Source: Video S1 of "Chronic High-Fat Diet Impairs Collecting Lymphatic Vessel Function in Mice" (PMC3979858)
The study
The authors feed mice normal chow or a high-fat diet and use near-infrared imaging in living, anaesthetised animals, plus tissue staining, to ask whether diet-induced obesity affects the form and function of lymphatic vessels.

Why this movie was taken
It is the normal-chow example for the function measurements. It shows the hind leg of a male FVB mouse after 17 weeks of chow (started at 4 weeks of age), with the afferent collecting lymphatic vessels that drain into the popliteal lymph node. The fluorescent tracer P20D680 (5 µL of 25 µM), which is taken up specifically by lymphatic vessels, was injected into the skin of the top of the foot. Grey level is tracer fluorescence (Cy5 filter set, stereomicroscope). Single panel, 1 frame per s, played at 10x speed; the printed clock runs from 0 to about 2 min 58 s. Scale bar 2000 µm. The lymph node is not labelled in the frames.

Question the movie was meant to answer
Does the tracer signal along the collecting vessels change over time, and if so, how often and how regularly?

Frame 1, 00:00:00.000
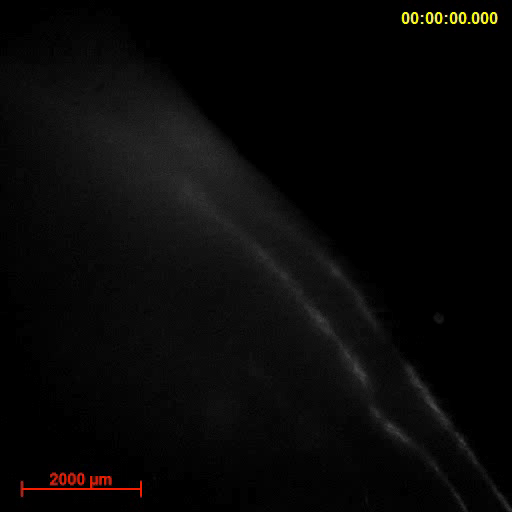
Two collecting lymphatic vessels are carrying tracer-labelled lymph up the hind leg, from the skin of the foot toward the popliteal node. P20D680 injected into the foot skin enters initial lymphatic capillaries and drains into these collectors, so the fluorescence reports how much labelled lymph each stretch of vessel holds. In collectors generally, one-way valves divide the vessel into short chambers, the lymphangions. Muscle cells in the wall fire pacemaker-driven, calcium-triggered contractions that squeeze lymph past the next valve, and the chamber then refills. Stretch tends to speed this pumping, while nitric oxide from the endothelium relaxes the wall. If these vessels pump, the signal at a fixed point should dip and recover rhythmically, and the recording will test how often and how evenly.

Both vessels already contain tracer along most of their visible length, so uptake and filling are under way. The lymph is unevenly distributed: brighter stretches alternate with dim ones, including a nearly dark gap in the outer vessel and a narrower one in its neighbour. These could be emptied, contracted lymphangions, valve sites or deeper segments; one frame cannot decide. Both vessels blur into a diffuse glow at one end, probably the knee side, where overlying tissue would scatter their light.

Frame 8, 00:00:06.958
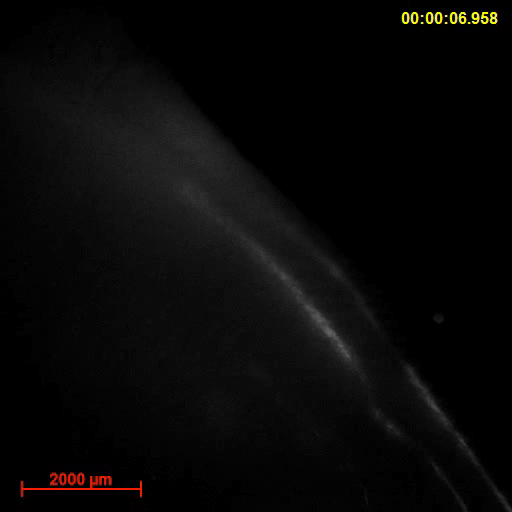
The inner collector is pumping: tracer-laden lymph shifts from its foot-side stretch into the stretch nearer the knee. Until about 5 s the middle of its column was already regaining lymph while the column's foot end lost some, as if a contraction had just ended. At 5 s the foot-side stretch briefly fills from below; between 5 and 7 s it loses about half its signal and the part nearer the foot goes nearly dark. The column beyond brightens by about a third in the same 2 s. Loss below paired with gain above argues for transfer toward the node rather than bleaching or a change in illumination. Probably a contraction wave is spreading between electrically coupled muscle cells, with valves limiting backflow, although neither wall motion nor valves are resolved.

The outer collector behaves differently. Its knee-side stretch dims abruptly at about 4 s, by roughly a fifth, and stays dim, while its foot-side stretch holds its signal, so the two vessels are probably paced independently. The inner vessel's dim gap has lengthened, so deeper position alone cannot explain it; emptying contributes. One transfer gives no rhythm yet; refilling must be seen.

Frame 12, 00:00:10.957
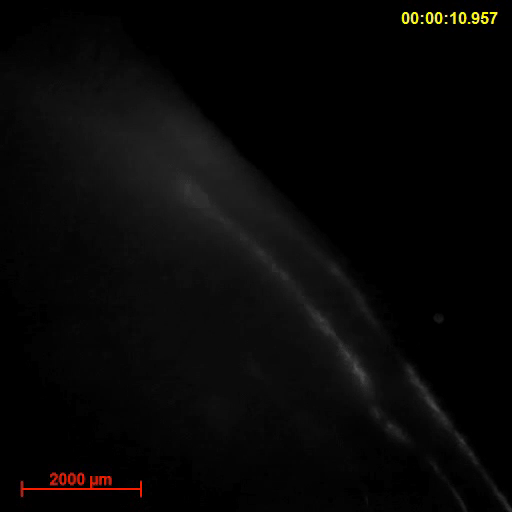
The inner collector refills only the near side of the region it emptied, then starts to discharge the column beyond it. From about 7 to 10 s the column's foot end extends roughly 0.5 mm back toward the foot, while the foot-side stretch regains very little and the gap below it stays dark. Because lymph returns first next to the full column and not from the foot, some backflow from the column, perhaps up to a closed valve, fits better than inflow from below. Slight inflow could contribute.

Between 10 and 11 s the middle of the column loses about 40% of its signal, while its foot end brightens and a patch appears at its knee end. Muscle in the middle has probably contracted, squeezing lymph both ways. The knee-end patch had itself faded at about 9 s as lymph just footward of it brightened, so the wave may have started at the knee end and spread footward. Once the middle starts to empty, it takes only about 1-2 s.

The outer collector's foot-side stretch holds steady, and its knee-side stretch recovers only slightly. The rhythm still needs repeated cycles.

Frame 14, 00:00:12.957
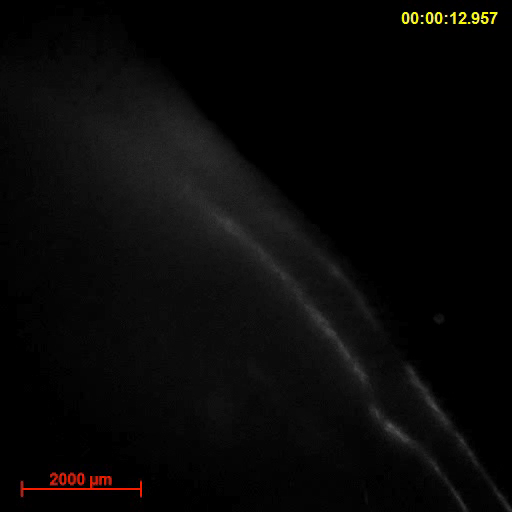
The inner collector is refilling from the foot side, so the stretch that emptied at about 5–7 s is being recharged for another possible stroke. Between 11 and 13 s its foot-side stretch brightens step by step, and the dim break farther toward the foot closes into a continuous line of lymph. Because the gain reaches the foot end of the visible vessel, inflow from the skin probably supplies much of it, through relaxed wall muscle. The foot end of the column dims meanwhile, so some backflow remains possible. A narrow dim site persists between the two stretches, perhaps a valve or a deeper dip.

Beyond it, lymph evens out along the column. The patch at its knee end fades while the lymph just footward of it brightens, so not all of this movement is clearly toward the node.

Emptying to substantial refilling has taken roughly 6 s, but this is not yet a full period. The outer collector changes little, again out of step with its neighbour.

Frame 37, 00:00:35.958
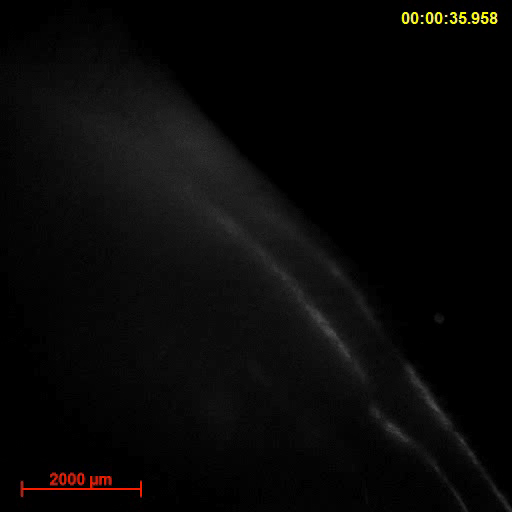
The inner collector pumps twice more in this interval, and its foot-side stretch makes a second deep stroke. The column's middle refills by about 17 s and stays full until 24 s. At 25-26 s it loses about a third of its signal while lymph gathers at its foot end and then bridges the narrow dim site. About 1 s later the foot-side stretch empties and a dark gap opens nearer the foot, as at 5-7 s. This order suggests that the contraction wave spread footward, from the column into the stretch below. In isolated rat mesenteric collectors, waves are also biased backward when inflow and outflow pressures are equal (PMC12148206).

The middle recovers over 2-3 s as lymph leaves the foot-side stretch and the column's foot end, so the emptied chamber probably supplies part of the refill. At 30 s the middle dims again by about 30% and its foot end brightens, only 5 s after the previous stroke; it recovers by about 33 s and then rests. Local strokes at about 11, 25 and 30 s are thus unevenly spaced.

The outer collector does not contract visibly, but its foot-side stretch brightens by about 12% within 1 s at 30 s and then fades slowly, as if a pulse of lymph had arrived from the foot.

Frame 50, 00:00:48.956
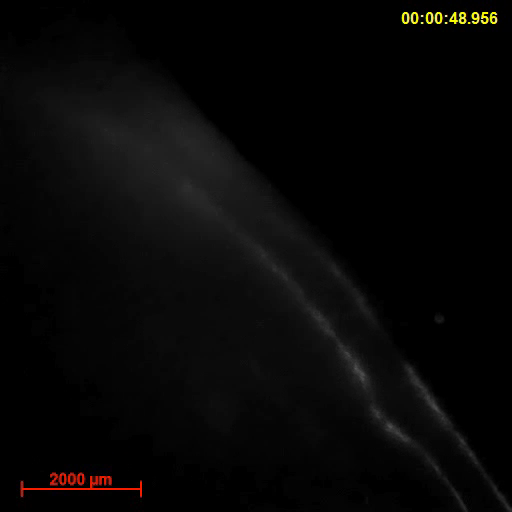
The inner collector fires again after about 17 s of quiet, this time in the column beyond the dim site. Until 44 s its filling barely changes. At 45 s the foot-side stretch gains lymph within 1 s all the way from the foot, as if a chamber farther down had emptied into it, and by 46-47 s the column has filled a little too. At 48 s its middle dims, losing about 40% by 49 s, while lymph gathers at its foot end and the narrow site brightens. Extra stretch from the arriving lymph may have helped to trigger this stroke, though pressure is not measured.

The knee end moves first: its patch fades at 46-47 s while lymph just footward brightens, then that lymph drops as the middle empties and the patch returns. A contraction that starts near the knee and runs footward would explain this order. Local strokes at about 11, 25, 30 and 48 s are 5 to 18 s apart, so firing is uneven.

The foot-side stretch stays filled, unlike at 5-7 and 26 s, so chambers need not empty together. The narrow site now partly fills, so fixed depth alone cannot explain it; a valve region remains plausible. The outer collector shows only slight shifts, supporting independent pacing.

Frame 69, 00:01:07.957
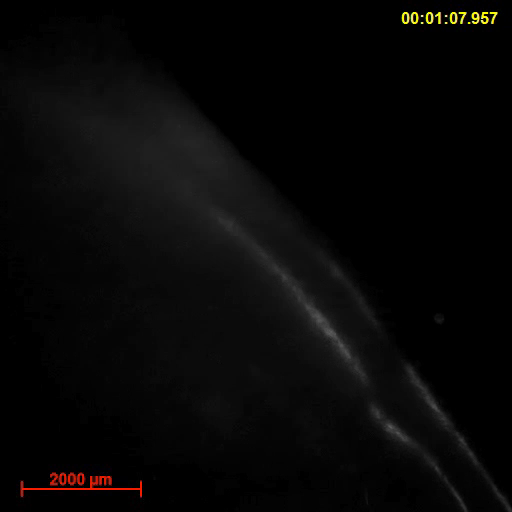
The inner collector recovers from its stroke at 48-49 s, then fires again at 59 s and empties its foot-side stretch directly afterward. By 52 s the column's middle has regained lymph while its foot end dims, so the lymph gathered there has probably moved back into the relaxed chamber. After a quiet spell the middle loses about 30% at 59 s, and its foot end and the narrow site brighten. At 60 s a dark gap opens in the foot-side stretch nearer the foot. This is the same order as at 25-26 s, column first and foot-side stretch next, so a wave spreading footward is again likely.

Recovery is fast: by 62-63 s lymph from the foot has closed the gap and left the foot-side stretch slightly fuller than before, and the column's middle fills progressively to 68 s. The narrow site darkens again, so its partial filling was temporary, which fits a valve region.

The column's knee end changes repeatedly: its patch fades about every 5-6 s, at 52, 57 and 62 s. Only the fade at 57 s is followed by emptying of the middle within 2 s. A small knee-end chamber may therefore fire more often than the wave it sends footward, although slight tissue movement may contribute.

The outer collector changes little.

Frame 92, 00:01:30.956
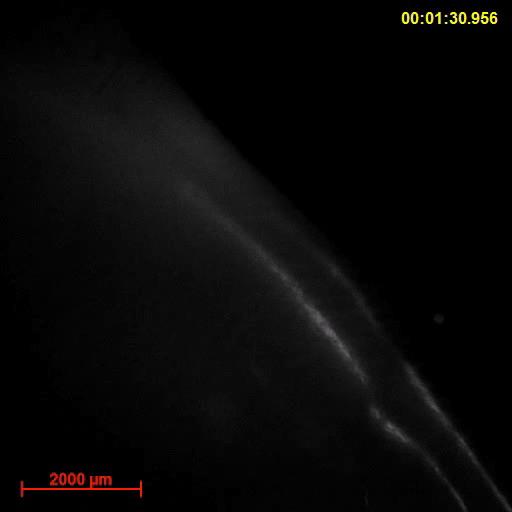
The inner collector contracts again as strongly as before, then its foot-side stretch sends a bolus of lymph into the column. By 70-71 s the middle has lost about 40% of its signal while its foot end and the narrow site have brightened; it recovers over the next 3-4 s, consistent with relaxing muscle and re-entering lymph. Local strokes at about 48, 59 and 70 s are each roughly 11 s apart, but the earlier ones were not so even.

At 76-77 s lymph arrives from the foot and overfills the foot-side stretch. At 78 s that stretch dims and a gap opens in it, while the narrow site and the column's foot end brighten sharply. By 84 s the column's middle is fuller than before the transfer. Loss below with gain above argues for propulsion toward the node, perhaps triggered by the arriving stretch. A brief, slight dip in the middle at 79 s suggests that a weak column contraction overlapped it. The foot-side stretch has mostly refilled by about 83 s, and the narrow site is dark again.

At about 83 s the column's knee end dims, leaving a separate patch beyond it, while the middle stays full; by 87 s the break has refilled. A local contraction there would explain this. The outer collector's foot-side stretch brightens slightly at 82-84 s, probably from a small pulse of inflow.

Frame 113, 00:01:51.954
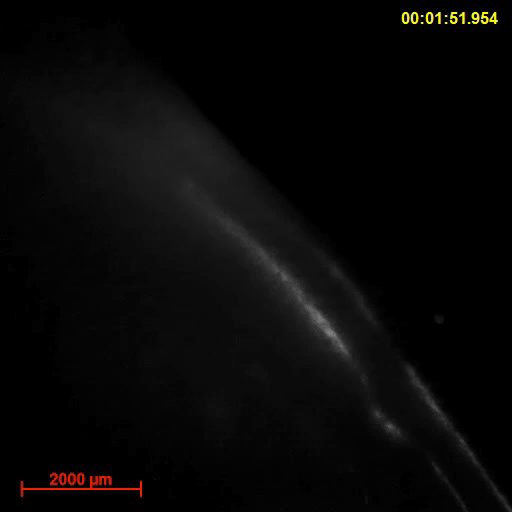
The inner collector fires three times in quick succession, then its foot-side stretch makes another deep stroke. At 92-93 s a pulse of lymph fills the foot-side stretch from below. At 94-95 s the column's middle loses about a third of its signal while its foot end gains strongly; similar strokes follow at about 99-100 and 104-105 s. Each time the middle starts to recover within 1-2 s and has largely refilled in 3-4 s. After a pause of about 24 s the spacing has shortened to 5 s, so pumping is recurrent but clustered.

At 110 s lymph again surges into the foot-side stretch. Within the next 1-2 s that stretch empties, leaving a gap toward the foot, and the column's middle and knee-ward part brighten sharply, by about 30-40%, while its foot end dims. This matches the transfer at 5-7 s and argues for forward propulsion, probably by a contraction wave crossing more than one chamber. Foot-side emptying at about 6, 26, 60, 78 and 111 s has been 18 to 34 s apart. At 5, 77 and 110 s it followed a filling pulse, so stretch could be recruiting the muscle, though pressure is not measured.

At 94 s lymph also bridges the narrow site, so a tightly closed valve there is less likely at that moment. The outer collector stays nearly steady.

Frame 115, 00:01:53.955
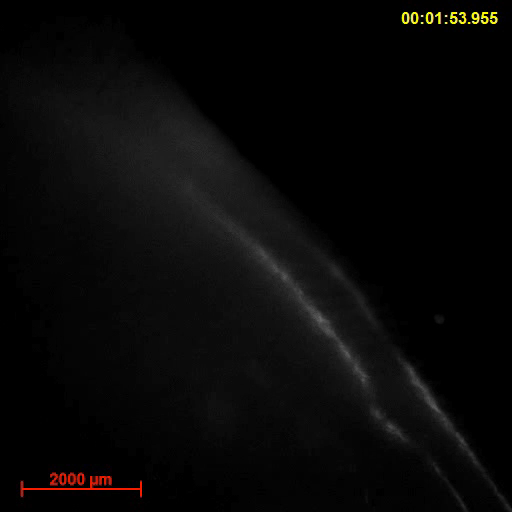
The inner collector's column contracts within 2 s of receiving the bolus from its foot-side stretch. From 112 to 114 s its knee end fades, then its middle loses nearly 30% and looks narrower, while its emptied foot end brightens and extends about 0.5 mm back toward the foot. This is the pattern of the earlier local strokes, about 9 s after the last one, so muscle in the middle has probably squeezed lymph footward, perhaps up to a closed valve. Some inflow from below could add to the foot end. The foot-side stretch itself has barely begun to refill: only a thin line of lymph re-forms across the gap nearer the foot.

The same sequence, transfer into the column and then a local stroke of the column, followed the first deep stroke, with a delay of about 5 s instead of 2 s. Stretch of the newly filled chamber could trigger it, but the timing is uneven.

The outer collector starts a transfer of its own. Between 113 and 114 s its foot-side stretch brightens by about a quarter, the lowest part dims, and lymph begins to enter the dark gap toward the knee. A contraction moving lymph toward the node would produce this.

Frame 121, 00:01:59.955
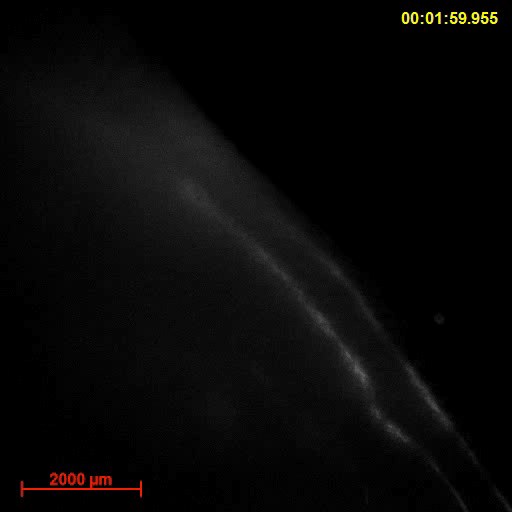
The outer collector completes its first clear pump-like transfer, while the inner collector refills and then fires again. Between 113 and 115 s, lymph at the foot end of the outer vessel drops to about a third of its level, and lymph crosses the dark gap into the stretch nearer the knee. Loss below with gain above suggests a contraction sending lymph toward the node, over several millimetres in about 2 s. The bridge fades and the foot end stays depleted at 120 s, so refilling there is slow or inflow is low. This vessel can pump, just rarely so far; its timing so soon after the inner vessel's deep stroke could be chance or shared drive.

The inner column's middle regains lymph by about 117 s. Between 119 and 120 s it dims and narrows, while its foot end brightens, the narrow site fills, and a knee-end patch appears. That patch had faded a second or two earlier as lymph just footward of it brightened, so the wave may again have begun at the knee end. The stroke follows the one at 113-114 s by about 6 s, so activity is clustering rather than keeping an even beat.

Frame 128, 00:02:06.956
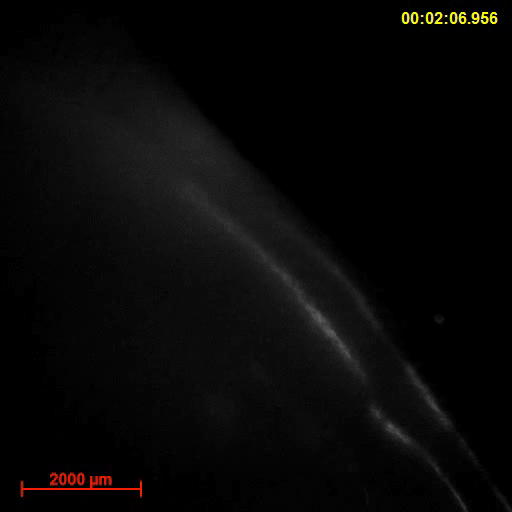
The inner collector refills the column it squeezed at about 120 s, then settles into a quiet, filled state. Within 1-2 s the foot end of the column dims while its middle brightens and broadens, so lymph held at the foot end has probably moved forward into the relaxing chamber. This matches the recoveries after earlier local strokes, and refilling again takes only a few seconds.

The knee-end patch does not travel on toward the node: by 122 s the brightest lymph there lies slightly footward, and by 124 s it has faded. This fits a small shift within a knee-end chamber better than clean ejection, though tissue movement remains possible.

From 124 to 127 s the middle stays full and the narrow site is dark again, so the cluster of firing has paused. The foot-side stretch meanwhile regains a continuous line of lymph toward the foot, completing its recovery from the deep stroke at 110-112 s, probably through inflow from the skin. That recovery took about 10 s, much longer than the 2-3 s after the stroke at 60 s. The outer collector's foot end stays dim, with no second transfer.

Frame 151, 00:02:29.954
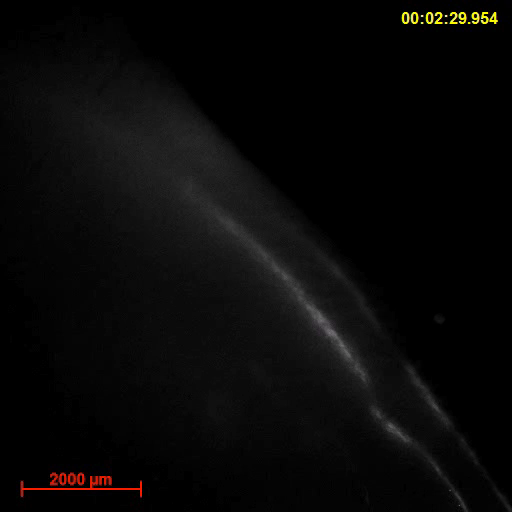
The inner collector makes two local strokes, and between them its foot-side stretch passes lymph forward. By 130-131 s the column's middle has lost about a third of its signal while its foot end has brightened and a patch has appeared at the knee end. The middle refills as the foot end fades, with most of the recovery within 3-5 s, and it stays full through 142 s. This stroke comes about 10 s after the one at 120 s.

From 143 to 145 s lymph surges in from the foot. At 144 s the upper foot-side stretch, just below the narrow site, loses over a third of its signal while the stretch nearer the foot fills and the column brightens toward the knee. A short contraction of that upper chamber, sending lymph forward and perhaps some back, would explain this. At 146-147 s the column's middle then dims by more than a quarter, its foot end brightens strongly and lymph bridges the narrow site: another local stroke, about 17 s after the previous one. The upper foot-side stretch refills at the same time, so inflow from below also feeds the bridge.

By 150 s the middle is full again and the column holds more lymph than at 127 s. The outer collector's foot end regains a little lymph in one step at 130 s, with no second transfer.

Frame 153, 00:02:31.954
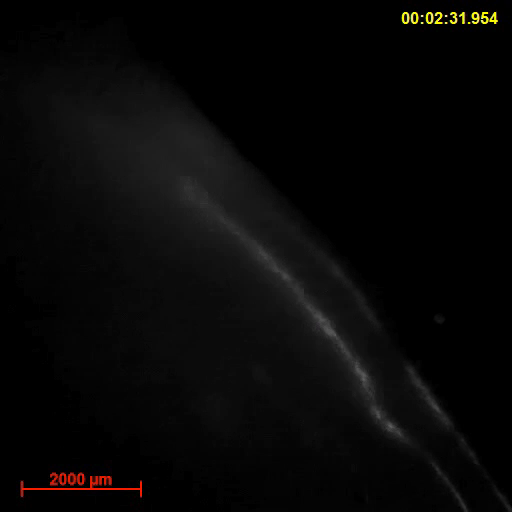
The inner collector makes another local stroke, and its middle empties in about 1 s or less. By 151 s the foot end of its column has already gained some lymph while the middle is still full and the knee-end patch has faded. By 152 s the middle has lost over a fifth of its signal and narrowed, while lymph has bridged the narrow site and the patch is returning. This repeats the pattern at 120 and 130 s. Muscle in the middle probably squeezed lymph both ways, so a valve at the narrow site, if there is one, was not fully holding lymph back at that moment.

The foot-side stretch also thins just footward of its brightest part as the column empties. As at 25-26 and 59-60 s, the column leads and the foot-side stretch follows, which fits a wave running footward. That stretch may have passed some lymph up into the bridge; forward inflow and backflow cannot be separated here.

The stroke comes only about 5 s after the one at 146-147 s, so firing is clustered and uneven. The outer collector shows no clear transfer.

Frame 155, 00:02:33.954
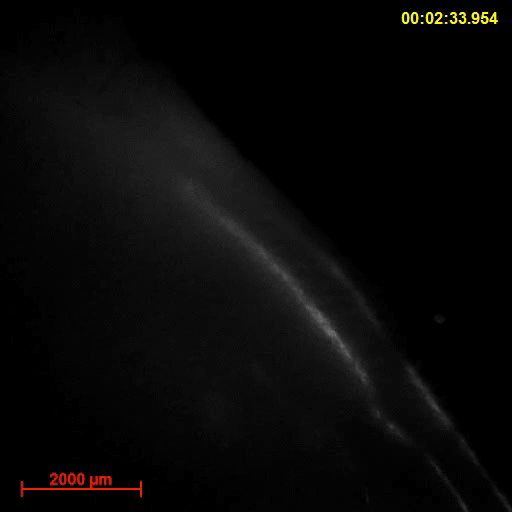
The inner collector refills the middle of its column while its foot-side stretch empties. By 153 s the middle has brightened and broadened, while the column's foot end, the bridge and the upper foot-side stretch have dimmed, with a dark gap opening farther toward the foot. Loss below paired with gain above supports forward transfer through the narrow site. Probably the middle relaxed while the foot-side muscle contracted, although passive drainage into the relaxing chamber could contribute.

This is a deep stroke: the foot-side stretch loses nearly half its signal, about as much as at 5-7 s and more than at 110-112 s. It comes about 42 s after that last full emptying, although the upper part had emptied briefly at 144 s; earlier emptyings were 18 to 34 s apart. As at 26 and 60 s, it followed a stroke of the column by about 1 s. A wave that runs footward can therefore still end with lymph moving toward the node, if valves limit the return. A faint line begins to re-form across the gap by 154 s.

The knee-end patch sharpens at 153 s and fades by 154 s as lymph spreads along the column, so onward ejection is not demonstrated. The outer collector stays nearly steady.

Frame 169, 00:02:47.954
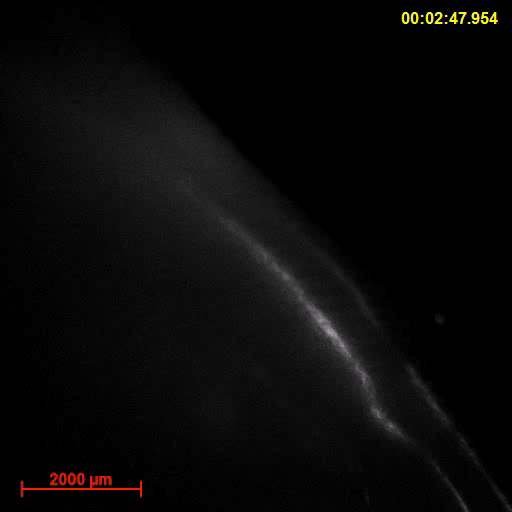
Both collectors pump in this interval. In the inner one, the column makes another local stroke at 156-157 s: its middle loses about a third of its signal while its foot end brightens, only 5 s after the previous stroke, and it refills within 3 s. Meanwhile the foot-side stretch recovers from its last emptying, and by 159 s it is a continuous line, probably refilled from the skin through relaxed muscle.

The outer collector makes a second, smaller transfer at 157-159 s. Its foot end and its filled foot-side stretch lose lymph, and lymph briefly bridges the dark gap toward the knee. The foot end recovers within a few seconds but the foot-side stretch stays about a fifth dimmer. The segment beyond the gap dims as well, so it may have contracted too. This comes about 43 s after the first transfer.

From 160 to 165 s the inner vessel rests, filled. At 166-167 s a pulse of lymph from the foot loads its foot-side stretch, and by 168 s lymph bridges the narrow site and the column brightens from its foot end through its middle, while the lower foot-side stretch dims. Because the middle gains, this is forward transfer rather than another local squeeze. It comes about 15 s after the previous emptying, the shortest interval so far for this stretch.

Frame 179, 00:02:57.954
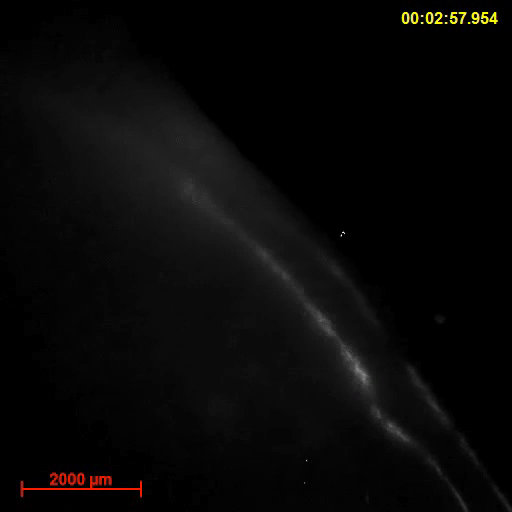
The inner collector reloads its foot-side stretch after the transfer at 168 s, then ends the recording with another local stroke. At 169-170 s the middle loses part of its bolus and then fills again; its foot end does not brighten, so this may be lymph passing on rather than a stroke. By 171-173 s the narrow site has dimmed and the foot-side stretch regains a brighter, continuous line of lymph, probably from the skin. The middle stays full through 176 s. By 178 s it has lost over a third of its signal, its foot end has brightened strongly, and a patch has reappeared at the knee end. Muscle in the middle probably squeezed lymph both ways. The narrow site brightens moderately, but the foot-side stretch below it barely gains, so backflow may have stopped there, as a valve would allow.

Clear local strokes at about 11, 25, 30, 48, 59, 70, 94, 99, 104, 113, 119, 129, 146, 151, 156 and 177 s are 5 to 24 s apart: on average about 11 s, or roughly five per minute, uneven. Foot-side emptying is separate and slower, at about 6, 26, 60, 78, 111, 153 and 168 s. The outer collector shows only slight shifts here, leaving two transfers in three minutes.

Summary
Two collecting lymphatics carry tracer-labelled lymph from the foot skin toward the popliteal node. In such vessels, muscle contraction empties chambers between valves; relaxation lets them refill. Here the inner collector pumps in two ways. The middle of its column makes 16 clear local strokes between 11 and 178 s: it loses about 20-45% of its signal within 1-2 s, lymph gathers at its foot end, and the middle refills, mostly within 2-5 s. Its foot-side stretch empties seven times, at about 6, 26, 60, 78, 111, 153 and 168 s. At 6, 78, 111 and 168 s this follows a pulse of lymph from the foot and fills the column; at 26, 60 and 153 s it follows a column stroke by about 1 s. The outer collector makes one strong transfer at 113-115 s and a smaller one at 157-159 s, and otherwise shows small filling steps. Contraction is inferred from lymph redistribution; valves and muscle are unresolved.

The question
Yes, the tracer signal changes repeatedly. The inner column's strokes, at about 11, 25, 30, 48, 59, 70, 94, 99, 104, 113, 119, 129, 146, 151, 156 and 177 s, average 11 s apart, or roughly five per minute. They are recurrent but irregular, with intervals of 5 to 24 s and clusters; six fall in the first half and ten in the second. Weaker dips at 79 and 169-170 s are not counted. Foot-side emptying comes every 15 to 42 s, about 27 s on average. The outer collector's two transfers, about 43 s apart, give no rhythm. Compare the filled column at 36 s, the emptied foot-side stretch at 112 s and the local stroke at 178 s. At 1 frame per s, events shorter than a second could be missed. One chow-fed animal cannot address diet.

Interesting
1. Column strokes may start at the knee end and run footward. A knee-end patch fades, and lymph just footward of it brightens, within 2 s before almost every stroke, more often than chance; not every fade is followed by a stroke. I am moderately confident: slight tissue movement contributes a little, and the wave is barely resolved at this frame rate. In isolated rat collectors, waves are also biased backward at equal inflow and outflow pressures (PMC12148206). Faster imaging with muscle calcium reporters would test this.

2. Local strokes load the column's foot end and brighten the narrow site, but usually the stretch below gains little. A valve near that site that limits backflow fits, though blur and inflow cannot be excluded. Particle tracking plus valve staining (for example integrin α9) could decide. The column at 0 s resembles that at 178 s, so a stroke probably just preceded recording.

3. Pulses of lymph from the foot come within about 1-3 s before several strokes and transfers. Stretch may trigger them: in mouse popliteal collectors, contraction frequency can rise tenfold between 0.5 and 5 cmH2O (PMC12148206). Confidence is moderate, because pressure is not measured here; controlled inflow would test it.

4. The outer collector's foot end is dimmer at 150 and 178 s than at 0 s, while its neighbour stays bright. General bleaching is therefore unlikely; falling tracer supply or low inflow is possible. Confidence is low to moderate. Reinjecting tracer within its drainage territory would test whether supply or pumping limits it.

